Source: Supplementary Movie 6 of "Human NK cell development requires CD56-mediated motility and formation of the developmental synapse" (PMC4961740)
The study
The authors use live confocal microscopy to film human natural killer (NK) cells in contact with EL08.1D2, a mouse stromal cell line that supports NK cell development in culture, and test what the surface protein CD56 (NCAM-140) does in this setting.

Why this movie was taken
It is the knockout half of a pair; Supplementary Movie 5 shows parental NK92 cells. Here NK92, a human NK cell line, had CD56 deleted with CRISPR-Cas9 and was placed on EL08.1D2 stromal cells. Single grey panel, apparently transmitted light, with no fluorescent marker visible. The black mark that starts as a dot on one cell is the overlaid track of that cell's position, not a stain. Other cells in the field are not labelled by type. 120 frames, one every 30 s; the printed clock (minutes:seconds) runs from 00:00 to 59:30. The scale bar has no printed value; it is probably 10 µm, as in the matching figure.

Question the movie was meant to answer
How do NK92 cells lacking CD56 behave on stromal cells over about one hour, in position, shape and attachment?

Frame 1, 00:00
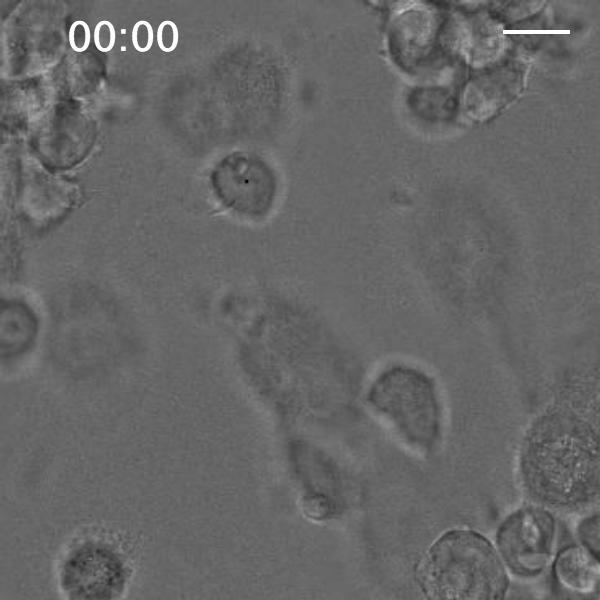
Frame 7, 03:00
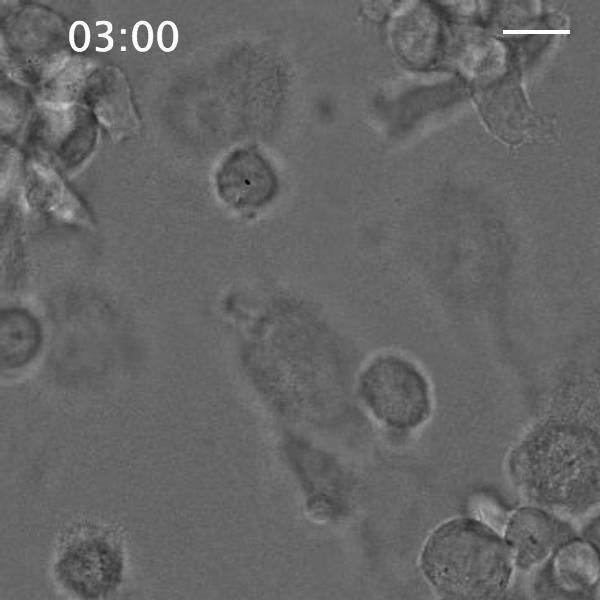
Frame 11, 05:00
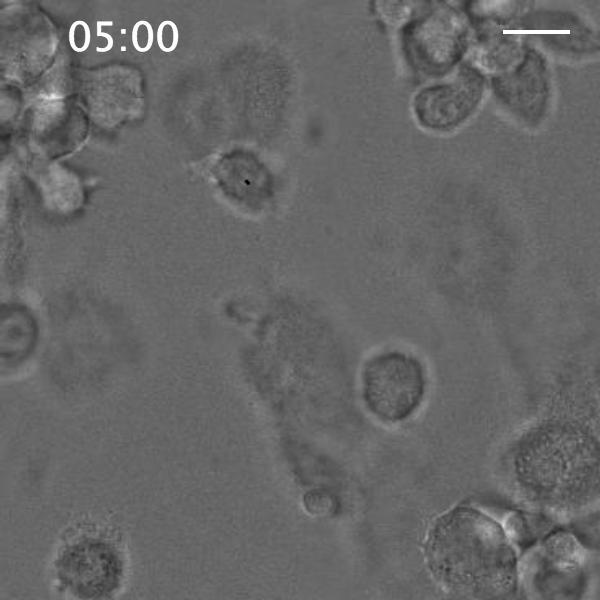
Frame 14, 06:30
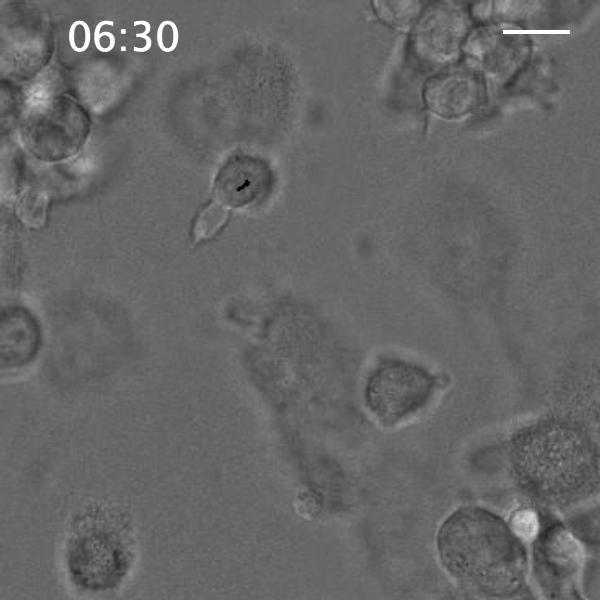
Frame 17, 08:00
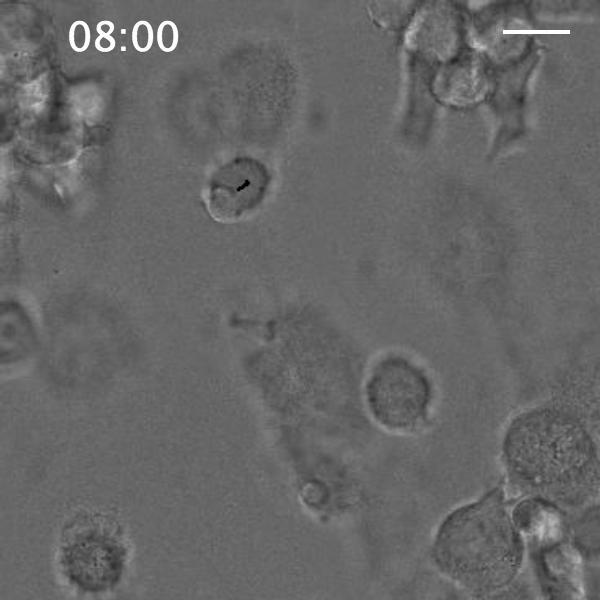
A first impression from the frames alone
A cell in contact with neighbours travels about two body diameters while the isolated cells stay put. Seen in frames: the large cell starts below a second granular round cell, moves stepwise past 13:00, 23:30 and 27:00, and by 32:00 lies about where that second cell had been. I estimate a net shift of about 20 µm if the bar is 10 µm, without leaving contact. The tracked knockout cell and its small neighbour stay within about one diameter over the same period. The notes describe each step but never add them up. Inference: if this is a knockout NK92 cell, losing CD56 does not stop translocation when another cell surface gives grip or pushes, so the defect could lie in traction on stroma or substrate. Alternatives are a rounded stromal cell, passive transport by the clump, or two cells confused in the overlap.

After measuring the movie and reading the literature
One large clumped cell shifts two body widths
In a film of natural killer cells lacking CD56, one large unlabelled cell in a clump (1 of 4 clump cells followed) shifts almost two body widths in half an hour while two lone cells stay put, but its identity and the cause are untested, and the paper's own plot already includes knockout cells that go about as far.

The reading that contact rescues movement lacks its key tests, and those available go against it. Of four clump cells that could be followed, one travels more than a body diameter; its large neighbour moves about 0.7 diameter by frame 52, and two cells in the other clump end about 3 and 1.5 µm from their start. In the parental movie the one pair in contact stays within 2 µm while a lone cell travels. No label identifies the cell, and clump motion cannot be fully subtracted.

The movement itself is real. The large granular cell at lower right is the same cell at 00:00 and 32:00. It shifts 163 pixels, 1.8 of its diameters, about 24 µm if the bar is 10 µm. Two of two lone cells end within about 2 µm of their start. Fixed features exclude stage drift.

It looks like a mixture of crawling and being carried. In the first 12 minutes the cell closes on its upper neighbour; at frames 61-65 it lobes upward and rises while the neighbour's outline hardly does. Between, from frame 25 to 52, the two keep a nearly constant spacing, and from 48 to 55 they step right together. A stromal process beneath also slides upward. Up to frame 52 about 10 of the cell's 16 µm are relative to its neighbour. Cause and force are not measured.

The cell may be a knockout NK92 cell: it blebs like its neighbours, the parental movie contains a similarly large round cell, and Supplementary Fig 2B shows NK92 cells of unequal size and knockout cells in clumps with long extensions. It is also 1.5 times as wide as the lone cells, so a rounded stromal cell is not excluded.

The paper reports reduced, not abolished, knockout movement. Its Fig 4e has knockout values averaging about 8 µm and reaching about 25 µm, so this cell would sit at the top of the published range. It scores NK–NK contact only in primary subsets (Fig 1d). The later study of the line finds conjugation with targets intact. No paper I opened splits knockout tracks by contact.

Two cautions: lone cells have summed paths of 20-24 µm against 32 µm, so the contrast is mainly persistence, though noisy; and the bar in Fig 4d is about twice the movie's for nearly the same field.

I keep only this: one unlabelled clump cell moved nearly two diameters, partly with its neighbours. That is ordinary until tracks are split by contact.

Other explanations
(1) Mostly passive transport by clump and moving stroma, about 20%: for, constant L-G spacing frames 25-52 and shared steps; against, approach in frames 1-25 and the frame 61-65 rise while G's outline hardly rises. (2) L is a rounded or loosely attached stromal cell and not a knockout NK92 cell, about 25%, compatible with either of the above: for, 90 px against 61-65 px for lone cells, granular, no label; against, lobed and blebbing like clump cells, a similarly large round cell sits in the parental movie, and Supplementary Fig 2B shows CD18-positive NK92 of clearly unequal size. (3) Contact restores travel in CD56-null cells, about 5%: for, L moves and 2 of 2 lone cells do not; against, 3 of 4 followed clump cells do not travel a diameter, and the parental pair in contact stays. (4) Swapped identity, splice or stage drift, under 5%: excluded by 30-s viewing and fixed references.

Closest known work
Nearest: PMC4961740 (opened; source), same line, movement reduced but not abolished, distribution reaching about 25 um. What is left as new is one clump cell's track, unlabelled. PMC7358009 (opened passages; eLife 2020): CD56-KO NK92 still conjugate with targets but polarise poorly; no NK-NK motility. PMC5225448 (opened passages): NK cells in contact dynamically polarise toward neighbours; activation, not translocation, no CD56 deletion. PMC3945532 (opened passages): NK migration differs widely between cells; no CD56 deletion. PMC13564093 (opened passages): CXCR4 in NK-stroma adhesion and migration on the same stroma; different receptor. My searches (titles and abstracts of open papers only) found no comparison of lone and clumped CD56-null NK cells.

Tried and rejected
Template tracking of deforming cells and of the shape-changing central stroma was unreliable (it jumped), so segmentation (lone cells) and hand ellipses (L, G) were used. Whole-clump subtraction could not be done: clump out of frame, G cut off after about frame 50-55. Step correlation of L with G was uninformative about the cause (x 0.77 overall, 0.30 without the late steps; y -0.39). The top-right clump's textured area shifted from x 459 to 467 px by frame 60 but to 440 by frame 120; an area centroid is not cell motion, so individual cells were read instead. Stage drift and splicing rejected. Frames 96-120, where a smaller cell seems to overlie L, were used only to follow L. Correction to my first version: I had said L moved independently for 23 min and shared steps from frame 46; the spacing data support only 12 min and frame 48.

